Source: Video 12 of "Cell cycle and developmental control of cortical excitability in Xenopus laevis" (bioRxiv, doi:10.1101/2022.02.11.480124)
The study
The authors film filamentous actin (F-actin) at the cell cortex of Xenopus laevis oocytes, artificially activated eggs and early embryos, and measure how it changes over time.

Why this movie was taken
It looks at the cortex of a dividing early embryo (about stage 5 according to the text), in a magnified view of the cleavage furrow and the cortex beside it. The embryo was injected with Alexa 647-conjugated UtrCH protein, a probe that binds F-actin; no drug treatment is stated for this movie. It is a single merged panel made from one fluorescence channel. Magenta is the raw UtrCH signal. Green is a 30-second difference image: only signal that increased relative to 30 s earlier is kept, and unchanging or decreasing signal is subtracted out. Overlap appears white. Frames are confocal maximum intensity projections (60x objective). The clock is min:sec, running from 00:00 to 06:05 over 74 frames (about 5 s apart). Scale bar 30 µm.

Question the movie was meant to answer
How does F-actin behave over time within the cleavage furrow, and how does this compare with the cortex outside it?

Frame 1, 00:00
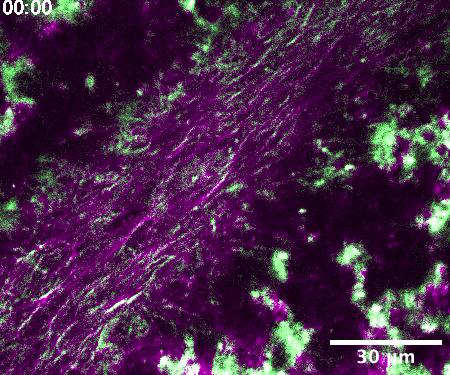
The system is the cortex of a dividing frog embryo cell, the thin actomyosin layer beneath the plasma membrane. During cytokinesis, the spindle signals the equatorial cortex to activate RhoA through Ect2. RhoA then drives formin-mediated actin assembly and myosin-II contraction, which pull in the furrow. Elsewhere, earlier work in frog and echinoderm embryos showed that the cortex is excitable: Rho activity triggers actin assembly, and F-actin feeds back to shut Rho off, producing travelling waves. UtrCH reports F-actin here, and the 30-second difference signal picks out where it has just increased. The question is whether furrow actin also turns over dynamically, and in what pattern.

At this moment the two regions are organised very differently. The furrow is already established as a broad band, tens of micrometres wide, of fine F-actin cables aligned mostly along its length, as expected if contraction and flow align filaments. Recent gains there are thin streaks and speckle scattered among cables that did not increase, so the array is probably being renewed piecemeal, although cables sliding sideways would also register as gains. Outside, F-actin is concentrated in blocky clumps and branching chains, many freshly increased and some bordering older F-actin, separated by actin-poor cortex. They resemble wave fronts, but one frame cannot show whether they travel.

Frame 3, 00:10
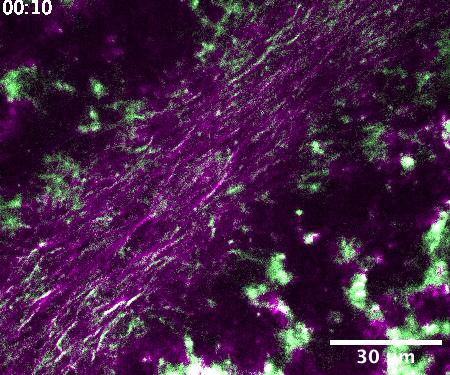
Outside the furrow, the cortex is building and dismantling F-actin within seconds. On one flank, a large, freshly assembled clump and the branching chain beside it thin to faint speckle in 10 s. Raw UtrCH signal drops there too, so filaments are really being lost, not just ceasing to accumulate. Nearby, two clumps grow toward each other and bridge a gap of several micrometres, while another chain thickens at one end as its other end fades. This paired gain and loss fits excitable dynamics, with Rho-driven assembly followed by delayed inhibition and filament disassembly, probably helped by cofilin. The joining favours spreading over simple blinking, but 10 s is too short to establish a travelling wave.

The furrow array barely changes: the same long cables stay recognisable and in place, with thin streaks of gain along some of them. Its overall architecture therefore outlasts the patches outside, although filaments within a cable could still be turning over.

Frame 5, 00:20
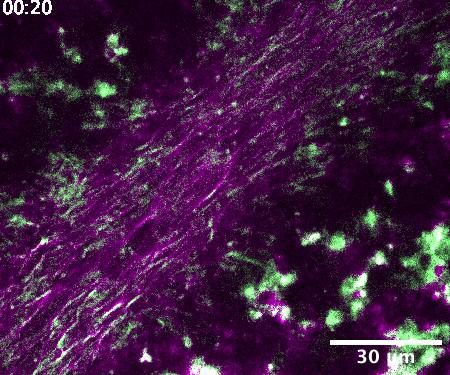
Outside the furrow, assembling patches are starting to leave older F-actin behind, which is better evidence for outward spread than the bridging seen earlier. One clump that was gaining F-actin almost throughout broadens, then develops a small core where F-actin remains but is no longer increasing, with gains continuing around it. A neighbouring clump carries fresh F-actin around much of an older core. This is what an excitable front should leave: assembly moves into rested cortex while delayed inhibition stops it behind. Spread is still only a few micrometres.

New foci also appear in nearly empty cortex and brighten over two successive 5 s steps, while a large clump nearby almost vanishes. Local ignition therefore accompanies spread, probably from small Rho fluctuations crossing threshold, although Rho is not imaged here.

The furrow cables hold their positions, with scattered thin streaks of gain, so their arrangement persists while the neighbouring cortex is remodelled.

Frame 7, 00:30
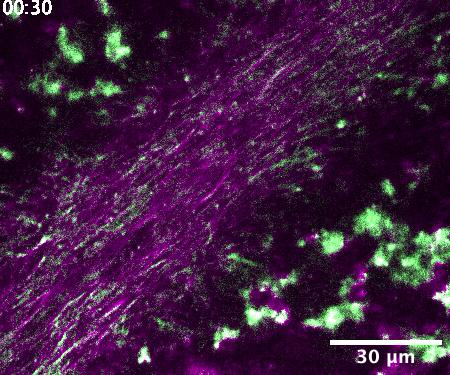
Outside the furrow, the assembly zones are now moving, with fresh F-actin advancing on one side and spent F-actin left on the other. In one chain, the part that was still assembling at 00:20 shrinks to older F-actin with little gain, while two foci at its far end enlarge and fuse into a band about 15 µm long. A nearby isolated focus roughly doubles in width, from about 4 to 8 µm, mostly in the first 5 s. This strengthens the case for local spreading over simple blinking, probably through Rho activation at the edge and delayed inhibition behind it, though no front has yet travelled far.

In the furrow, the cables stay put, but the gains along them change: some strong streaks stop increasing while others begin. Diffuse gains fade by over a third at the margin away from these patches, but hardly change at the margin facing them. Assembly there therefore looks intermittent within a lasting scaffold, although small cable shifts could contribute.

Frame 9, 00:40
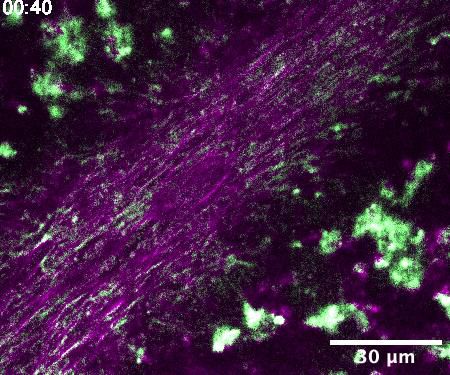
Outside the furrow, F-actin assembly is spreading by ignition at patch edges and by the joining of neighbouring patches. On one flank, an elongated patch widens from about 6 to 11 µm in 10 s, while its neighbour opens into a ring of gain around a core of older F-actin. On the other flank, separate clumps merge into a continuous band, and a few faint foci grow into a strand about 10 µm long. Another patch pushes out a curved arm around actin-poor cortex. The broken, bending outlines suggest that fronts advance only into cortex that has recovered, probably steered by refractory zones from earlier assembly.

Next to the merging clumps, one large assembly zone collapses to scattered fragments, mostly within the first 5 s, so termination can be as abrupt as ignition.

The furrow array keeps its layout, with intermittent streaks of gain and no comparable expanding patch, so any turnover there remains confined to a lasting cable framework.

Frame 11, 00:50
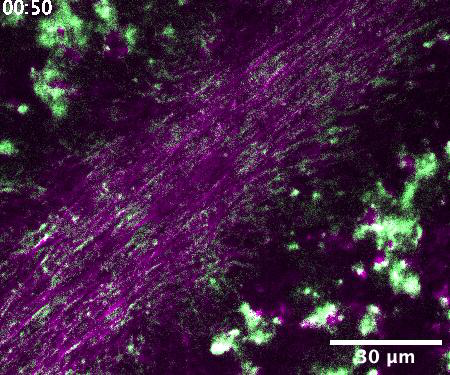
Outside the furrow, patches that had just spread or merged are now being switched off from within, while assembly survives at their edges. The ring seen at 00:40 opens into spent, dimming F-actin with a fresh focus only on its outer side. The patch with the curved arm breaks in two: F-actin at the junction stops increasing, and the arm persists as a separate focus. The large merged band develops a spent notch and narrows. This is what delayed inhibition behind a front predicts, and it explains how continuous fronts break into pieces. An isolated focus about 6 µm wide nearly disappears, mostly within 5 s, while the end of a nearby chain broadens.

Not every focus spreads. Two small puncta just beside the furrow keep gaining F-actin without enlarging, perhaps because cortex there is less excitable or because they are small protrusions.

The furrow cables persist, with only scattered, shifting gains along them.

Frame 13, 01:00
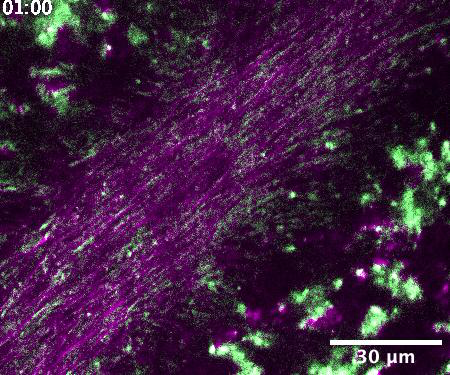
Outside the furrow, assembly fronts are moving off and leaving spent F-actin behind, the clearest local travel so far. The large merged band loses its gains progressively over 10 s, leaving dim older F-actin with a few puncta. Gains persist where its outer end joins the strand above, which thickens and extends into a column about 12 µm long. In a patch nearer the furrow, small foci at one edge enlarge and join it, shifting the assembly zone several micrometres, while older F-actin remains on the opposite side. This leading-gain, trailing-loss order is expected if Rho-driven assembly spreads into recovered cortex and delayed inhibition follows, although neither is imaged.

Of the two puncta beside the furrow, one still gains F-actin but the other fades to diffuse speckle, so they do not behave as a stable pair.

The furrow cables keep their arrangement, with shifting streaks of gain but no organised front crossing them.

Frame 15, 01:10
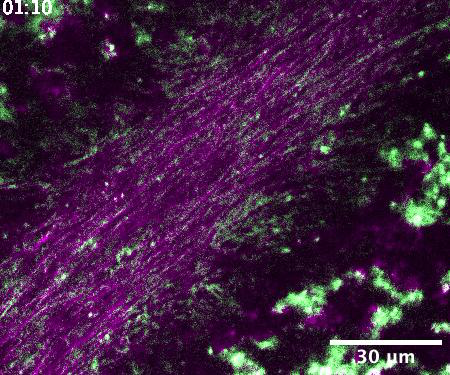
Outside the furrow, F-actin assembly is being reorganised into narrow, linked fronts. On one flank, a patch extends several micrometres toward the furrow while older F-actin stays on its far side. The diagonal chain beside it thins and shifts away from a spent strip, and small foci between them begin to bridge the gap. The result is a broken arc nearly 40 µm long around actin-poor cortex. This fits neighbouring fronts joining where cortex has recovered, with Rho activity probably the spreading signal. The nearby 12 µm column loses its upper half but broadens at its lower end, so gain and loss remain paired within one structure.

On the opposite flank, a streaked patch stops assembling, mostly within 5 s, and dims to faint older F-actin.

Furrow cables keep their arrangement. At one margin, however, diffuse gains strengthen into fine, oblique streaks over about 15–20 µm. New filaments may be aligning with the band there, although cortical flow bringing in existing F-actin would look similar.

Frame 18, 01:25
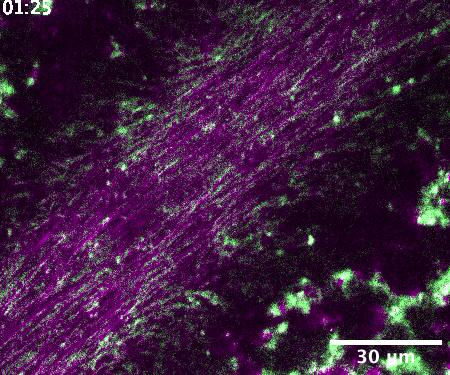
Outside the furrow, the linked arc seen at 01:10 is being dismantled by shutdown from within. Its patch nearest the furrow develops spent cores by 01:20 and then breaks into separate foci. The middle segment first strengthens, then gains a spent pocket on its inner side. Meanwhile, a fresh patch beyond the arc's far end expands until it almost joins the arc, so delayed inhibition in one place coincides with spread in another. The column loses its outlying foci, and its assembly edge withdraws from the furrow.

Beside the furrow, several F-actin puncta drift 2–3 µm, mainly parallel to the cables, while puncta inside the band barely move. The cortex at this margin is therefore probably flowing, rather than the whole embryo shifting, so some furrow gains may be transported F-actin.

The fine marginal streaks from 01:10 are subsiding, their gains down by about a quarter at 01:25. Gains meanwhile roughly double at the opposite margin and rise along some cables, without a clear travelling front.

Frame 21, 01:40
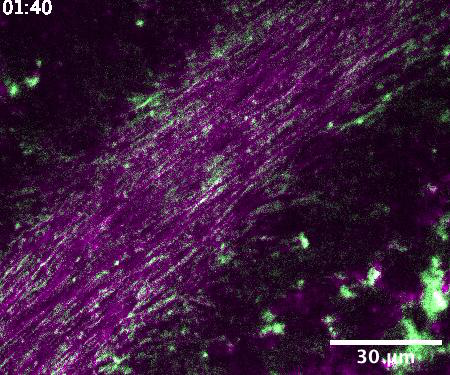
Outside the furrow, assembly is retreating from the arc and concentrating at its far end. The patch nearest the furrow fades to dim older F-actin, mostly by 01:35. The central junction loses its gains while its outer branch stays active. A middle patch splits, and its fresh part shifts several micrometres away from spent F-actin. Meanwhile, the outermost patch extends into a column about 16 µm long, as a nearby large patch collapses to fragments. Shutdown and spread remain coupled, probably through delayed inhibition of Rho.

At the furrow margins, F-actin is becoming aligned with the band. Two drifting puncta become linked by a thin cable about 20 µm long by 01:35, and diffuse gains at the opposite margin sharpen into a short oblique streak. Flow could be aligning existing filaments, with or without new assembly.

Inside the furrow, a small patch of gain emerges at 01:30 and persists, but stays confined among lasting cables. Assembly can therefore cluster there, although no spreading front is evident.

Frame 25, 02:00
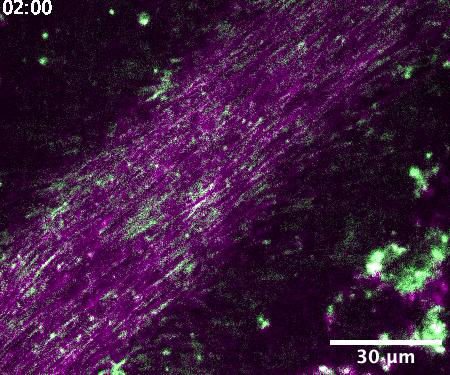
Outside the furrow, assembly is spreading as a front rather than only along chains. The outermost column breaks apart: its upper half swings and broadens inward by several micrometres, leaving spent F-actin on its trailing side, while the lower part persists separately. The middle patch strengthens and joins a small neighbouring arm, so by 02:00 the three nearly enclose a pocket of actin-poor cortex. Farther along, an old patch reignites on its furrow-facing side. This order fits Rho-driven advance with delayed inhibition.

In the furrow, gains now cluster in larger zones. The patch noted at 01:40 shifts several micrometres and comes to flank both sides of a bright cable that stays put, while a second patch, about 12 µm long, emerges about 20 µm away by 01:55. Assembly may therefore propagate through the lasting array, weakening my view that it stays confined, though separate ignitions could look similar.

The thin marginal cable largely disappears by 01:55, so that alignment was transient.

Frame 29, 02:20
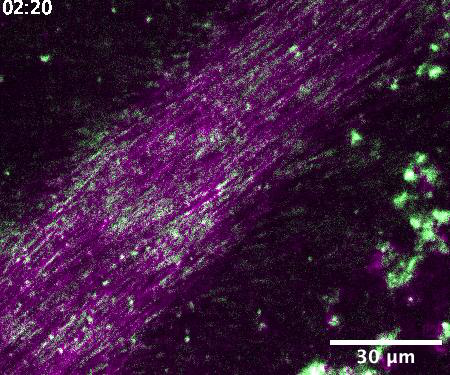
Outside the furrow, assembly is jumping into the gap between two active patches while the older front behind it shuts down. From 02:05 to 02:10, small foci ignite between the pocket and the patch farther along the flank. By 02:20 they have enlarged into a broken chain about 35 µm long. Meanwhile, the patch bounding the pocket on its furrow side loses most of its gains between 02:10 and 02:20, leaving spent F-actin, and the middle patch narrows to a curved band. New ignition at separate points suggests that the gap had recovered excitability, though spread below detection could have seeded it. A focus also ignites near the furrow margin at 02:10 and persists, so that cortex is not simply inert.

In the furrow, the central gains broaden over about 25 µm on both sides of the bright cable, which lengthens. In the half facing the active patches, their strongest part stays near the cable until 02:10, then moves about 10 µm along the band by 02:20. The cables there drift only 1–2 µm in that time, so transport cannot account for it. Assembly is therefore probably starting to spread lengthwise through a lasting array.

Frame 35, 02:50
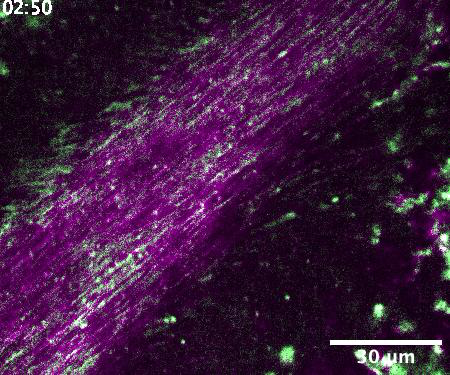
Furrow assembly is now travelling along the band as a front, faster than the cables that carry it. Its strongest gains move about 20 µm lengthwise between 02:20 and 02:40, then slow. The brightest cable slides in the same direction, but only about 6 µm by 02:50 and with almost no sideways motion. Sliding alone therefore cannot explain the advance; actin assembly spreading into neighbouring filaments, probably under furrow Rho, fits better. The cables are not fixed in place but flow lengthwise, perhaps under myosin tension. The nearby furrow edge draws in several micrometres without matching sideways cable movement, as expected if marginal F-actin is lost or folds inward. Along the far margin, oblique tufts of gain strengthen from 02:30 and shift about 12 µm the opposite way by 02:50, so fronts need not share one direction.

Outside, the curved band loses its gains within 10 s, while the merged clumps above consolidate until about 02:35 and then develop spent cores. Assembly persists at their edges, as delayed inhibition predicts. Separate foci ignite in quiet cortex and enlarge over 15–20 s, so the emptied cortex is again excitable in places.

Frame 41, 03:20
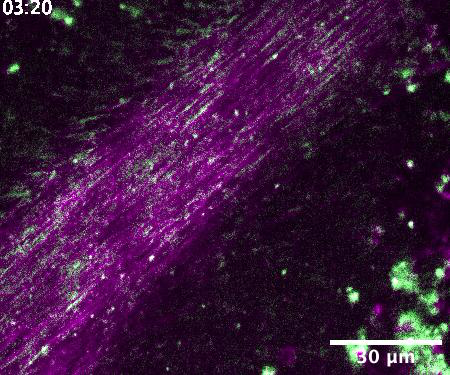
Outside the furrow, F-actin assembly is spreading from small foci while older clumps shut down. One focus at the end of a thin chain ignites by 02:55 and grows to about 7 × 9 µm by 03:15. A nearby patch widens from about 4 µm to more than 10 µm, merges with its neighbours, then develops a spent core by 03:20. Meanwhile the chain above largely collapses by 03:00. An isolated focus and a doublet never enlarge much and dim to older F-actin. Ignition therefore does not guarantee spread, perhaps because Rho activity stays too small or meets refractory cortex.

In the furrow, the front seen at 02:50 creeps about 10 µm farther along the band and loses a third or more of its gain, while a diffuse zone emerges by 03:10–03:20 in a central stretch that was gain-poor at 02:50. Another zone, near one margin, strengthens around 03:05–03:15 and then weakens. Cables near the fading front slide only 1–2 µm, so this replacement of one zone by others reflects recurrent actin assembly rather than passive sliding. Marginal tufts also fade in one stretch as fresh oblique streaks appear farther along.

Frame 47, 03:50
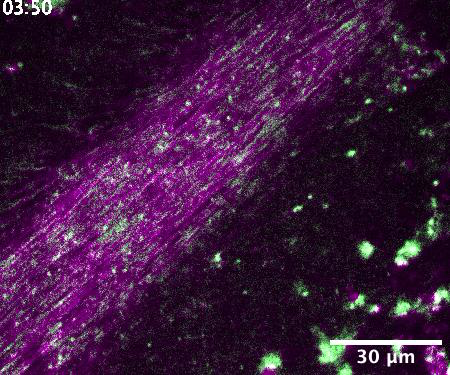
Gains in the furrow now cluster in several zones. The central zone from 03:20 strengthens by about 03:30, then breaks up as other zones appear farther along the band and nearer the margin facing the active patches. By 03:45–03:50 fresh streaks also line that margin, while the oblique tufts at the opposite margin mostly fade. The strongest central gains shift about 6 µm across the band, whereas the cables show almost no sideways motion and the near edge moves no more than about 2 µm, outward in one stretch and inward in another. Assembly spreading from filament to filament, or separate ignitions in turn, therefore explains the shift better than a sideways slide of the whole band.

Outside, the large clump hollows into a crescent by 03:30 around dimming F-actin. Its active end moves about 5 µm, and a chain of foci lights up ahead, as expected of an advancing front with delayed inhibition behind. A separate focus, barely visible at 03:35, reaches 4–5 µm by 03:50, and the merged patch breaks into discrete foci. Compared with these patches, furrow assembly is finer and more diffuse, and follows a lasting scaffold.

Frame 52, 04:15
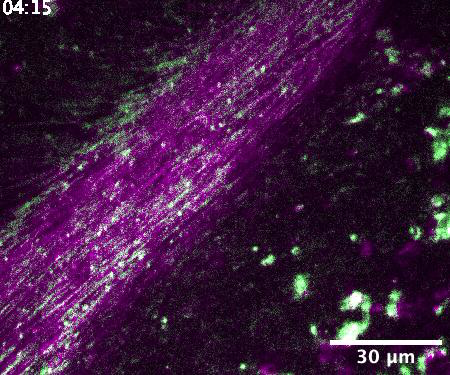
Outside the furrow, one focus completes a whole excitable cycle. It brightens until 04:00, sends out a short arm, stops gaining F-actin by 04:10, and by 04:15 is dim spent F-actin with a small fresh focus beyond the arm's tip. The adjacent clump shuts down from one end while assembly advances along the chain ahead, and two lower patches extend toward each other and join through a thin arm by 04:10. A weak focus closer to the furrow grows to about 4 × 7 µm. Activation at the edge with delayed inhibition behind accounts for all of this.

In the furrow, gains partly sort into two lengthwise zones: streaks in the half facing these patches, and oblique tufts along the opposite margin that strengthen from 04:05. Within the streaked half, one gain zone moves nearly 20 µm along the band, several times farther than the cables drift, while another zone ahead of it barely advances. Assembly is therefore probably spreading again, unevenly, through that half. The band's near edge withdraws by up to about 4 µm in one stretch, so marginal F-actin is still being lost or folded in there.

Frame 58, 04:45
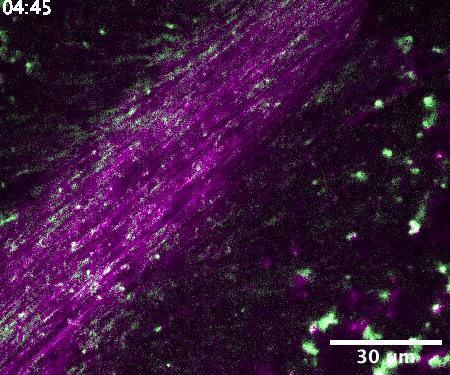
Outside the furrow, the patches that had joined by 04:15 are now shutting down in sequence while assembly survives beside them. The upper clump begins to lose its gains by 04:20 and is mostly spent, dimming F-actin by 04:30; the lower one follows by 04:40. Meanwhile, a small neighbouring focus spreads into a bar about 7 µm long and persists. The isolated focus nearer the furrow goes spent from one end, shifting its assembly zone about 3 µm: a miniature front, with delayed inhibition probably behind it. A punctum nearby stops gaining without ever spreading.

In the furrow, the oblique tufts at the far margin peak around 04:20–04:30 and then loosen, while the streaks in the opposite half become sparse and scattered by 04:40–04:45. Diffuse gains rise in a stretch of the far half between them, so sites of renewal are again changing within the lasting array. The near edge keeps withdrawing, leaving faint, roughly parallel streaks of gain in adjoining cortex, perhaps weak assembly or flow-aligned F-actin. The leading streaked zone still creeps nearly 10 µm along the band as it fades, outpacing the 2–3 µm of cable slide, so lengthwise spread continues even as assembly dies down.

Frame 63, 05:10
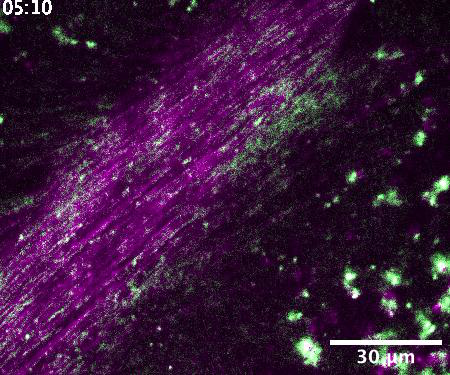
The furrow now gives its clearest sign yet of large-scale actin assembly. The faint streaks beside its near margin at 04:45 strengthen from 04:50 and lengthen along the band, becoming a diffuse zone roughly 35–40 µm long and 10 µm wide by 05:10, with gains also appearing among adjacent cables. The growth is gradual and mesh-like, which favours assembly spreading along and into the band, probably driven by furrow Rho, over a few cables sliding or weak flow-aligned F-actin. Meanwhile, the upper tufts at the opposite margin fade, and another zone strengthens farther along that margin by 05:00, then loosens. Renewal is thus again patchy and staggered.

Outside, the lower clump goes spent at one end by 05:00, leaving assembly at the other. Around the dimming F-actin, foci ignite and grow to about 4–5 µm by 05:10, and gains return over one spent patch at 05:05. Some cortex therefore regains excitability within about 20 s, before its older F-actin has fully cleared.

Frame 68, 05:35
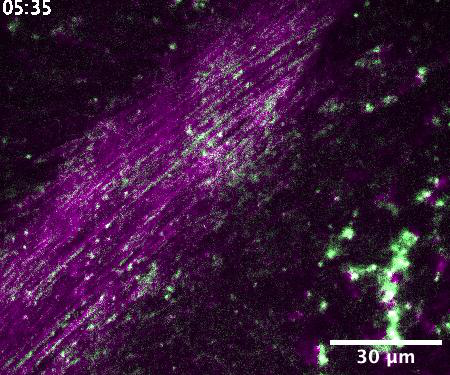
The furrow's large assembly zone is travelling into and along the cable array. The diffuse marginal gains seen at 05:10 fade from their outer side, mostly from 05:20, while dense streaks and puncta strengthen among adjacent cables, so by 05:35 the zone's strongest part lies some 25 µm away, mainly along the band and partly inward. That is about 1 µm/s, several times faster than the cables beside it drift in the same direction, and total F-actin rises and falls with the passing zone. Actin assembly spreading as a wave through the furrow explains this better than cable sliding; separate ignitions in strict order remain a weaker alternative. The near edge withdraws by about 4 µm in the stretch the wave has left. Gains along the opposite margin meanwhile become sparse and F-actin persists there.

Outside, separate foci fuse into a front. Two join by 05:20, assembly extends away from them, and by 05:35 a column about 30 µm long has a side arm linked to a neighbouring focus. A spent pocket is already opening within it. The bright clump nearby hollows by 05:20 and collapses, consistent with delayed inhibition, while two foci grow closer to the furrow.

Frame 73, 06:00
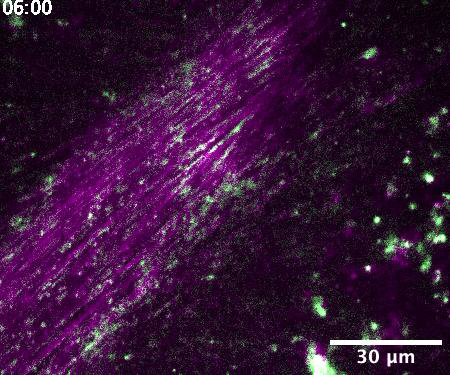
The cortex outside the furrow completes another excitable cycle as the 30 µm column shuts down from its spent middle outward. By 05:45 the pocket has cut the column in two, leaving F-actin that is dimming by 06:00. The upper remnant shrinks to a few foci and the side arm to a punctum, while new foci appear just beyond. The two foci nearer the furrow also go spent, yet a neighbour enlarges to about 4 × 6 µm and another patch expands strongly. Local delayed inhibition explains these staggered fates.

In the furrow, one stretch of the near edge withdraws roughly 8 µm while a focus outside barely moves, consistent with myosin-driven narrowing, inward folding or loss of marginal F-actin. The wave that crossed the array until 05:35 has now stalled: its strongest gains peak around 05:45, sharpen into cable-aligned streaks, and move only about 4 µm, no more than the cables themselves drift. Diffuse gains persist along the margin beside them. Spread here is therefore a burst followed by arrest, perhaps because the wave has met filaments still refractory from earlier assembly. Gains also rise near the opposite margin, so renewal remains patchy.

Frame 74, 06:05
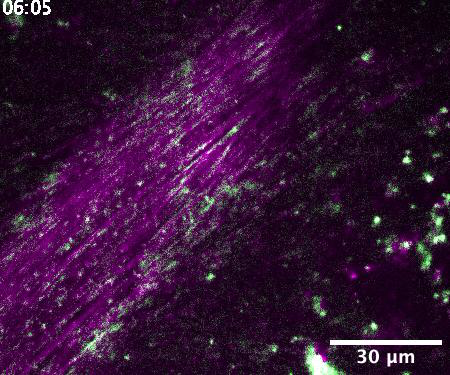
In the final 5 s, the cortex outside the furrow is still switching assembly off and on within micrometres. The focus that had enlarged by 06:00 now goes spent on the side away from the furrow, leaving a thin crescent of gain, and the strongly expanding patch develops its first spent notch. The upper remnant of the old column splits around F-actin that is no longer increasing. Beside it, two foci join into a curved bar about 7 µm long. Delayed inhibition behind advancing edges explains all of this, although Rho was never imaged.

The furrow keeps its cables and cable-aligned streaks of gain, with one marginal streak sharpening. The brightest streak and two puncta outside the upper furrow shift about 1 µm lengthwise, while foci farther away stay put, so local cortical flow still adds to the gains.

Overall, furrow F-actin is renewed by recurrent, fine, cable-aligned assembly that at times travels along the band several times faster than the cables drift, in bursts that then stall. Outside, assembly forms stronger, discrete, short-lived fronts in cortex that clears between them. The furrow therefore probably carries excitable waves of its own, superimposed on a lasting array.

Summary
The embryo cortex runs two F-actin programmes side by side. In the furrow, probably under sustained Rho and myosin-II activity, aligned cables form a band that persists throughout. Total F-actin in the band rises by about a quarter until about 04:00 and then declines. The cables slide slowly lengthwise, by a few micrometres per minute, with little sideways motion. Over them, zones of net assembly come and go and at times travel: along the band at 02:10–02:50, again at 03:50–04:40, and from the near margin into the array at 04:50–05:35. The near edge withdraws several micrometres without matching sideways cable movement, so marginal F-actin is probably lost or folded inward.

Outside, F-actin forms discrete patches that ignite, spread, merge, become spent inside and fade within tens of seconds. Examples are the ring opening at 00:40–00:50, the focus completing a cycle by 04:15 and the column splitting at 05:35–06:00. This fits known excitable dynamics, with Rho autoactivation at the front and F-actin-dependent inhibition behind [PMC4905281], although Rho was not imaged. Patches become sparser over the movie, especially on the flank that is nearly clear by 02:00.

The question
The movie largely answers it. Furrow F-actin is dynamic and wave-like within lasting cables. In areas about 8 µm wide, raw UtrCH typically rises by about 20% and falls again, so the gains are net assembly, not only cables shifting. The clearest fronts move about 20 µm in 20 s (02:20–02:40) and about 25 µm in 25 s (05:10–05:35), near 1 µm/s, whereas nearby cables drift about 0.1–0.2 µm/s. Travel is in bursts: the last front stalls after 05:35. Fronts in the half facing the active patches run one way; gains along the far margin sometimes run the other.

Outside, gains are stronger and more compact, with fresh edges, spent cores and clearing between fronts (00:40–01:00, 03:20–03:30, 05:35–06:00). Furrow gains are weaker, finer and cable-aligned, above F-actin that never clears. One explanation is stronger negative feedback in the furrow: in frog embryos the Rho inhibitor RGA-3/4 is enriched relative to F-actin at the equator [PMC9206115]. Gains return at intervals of roughly 90 s in both regions, but six minutes is too short to establish a period.

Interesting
1. Patches thin out beside the furrow. Large clumps on one flank at 00:00–00:50 are reduced to a few puncta by 02:00, and the other flank keeps a sparse zone. A longer recording of the same field (Supplemental Movie 11) shows patches across the whole cortex before the furrow forms, so the clearing follows furrow formation. The furrow may suppress flanking excitability, perhaps by competing for Ect2 or actin regulators. The thinning is clear, the cause uncertain; cortical tilt or cell-cycle change could contribute. Test with a Rho reporter, a membrane marker and displaced spindles.

2. Assembly returns over a spent patch by 05:05, about 20 s after gains stopped and before its older F-actin has cleared. Recovery may depend on an inhibitor such as RGA-3/4, which follows Rho waves in an F-actin-dependent way [PMC9206115], more than on total F-actin. Moderately sure from one site, since foci could arrive from neighbouring cortex. Test by imaging Rho, RGA-3/4 and F-actin together.

3. Small puncta gain F-actin among the furrow cables, notably at 04:15. They could be microvilli, membrane folds or assembly nodes. Their presence is clear, their identity a guess. Test with membrane and formin markers at higher axial resolution.

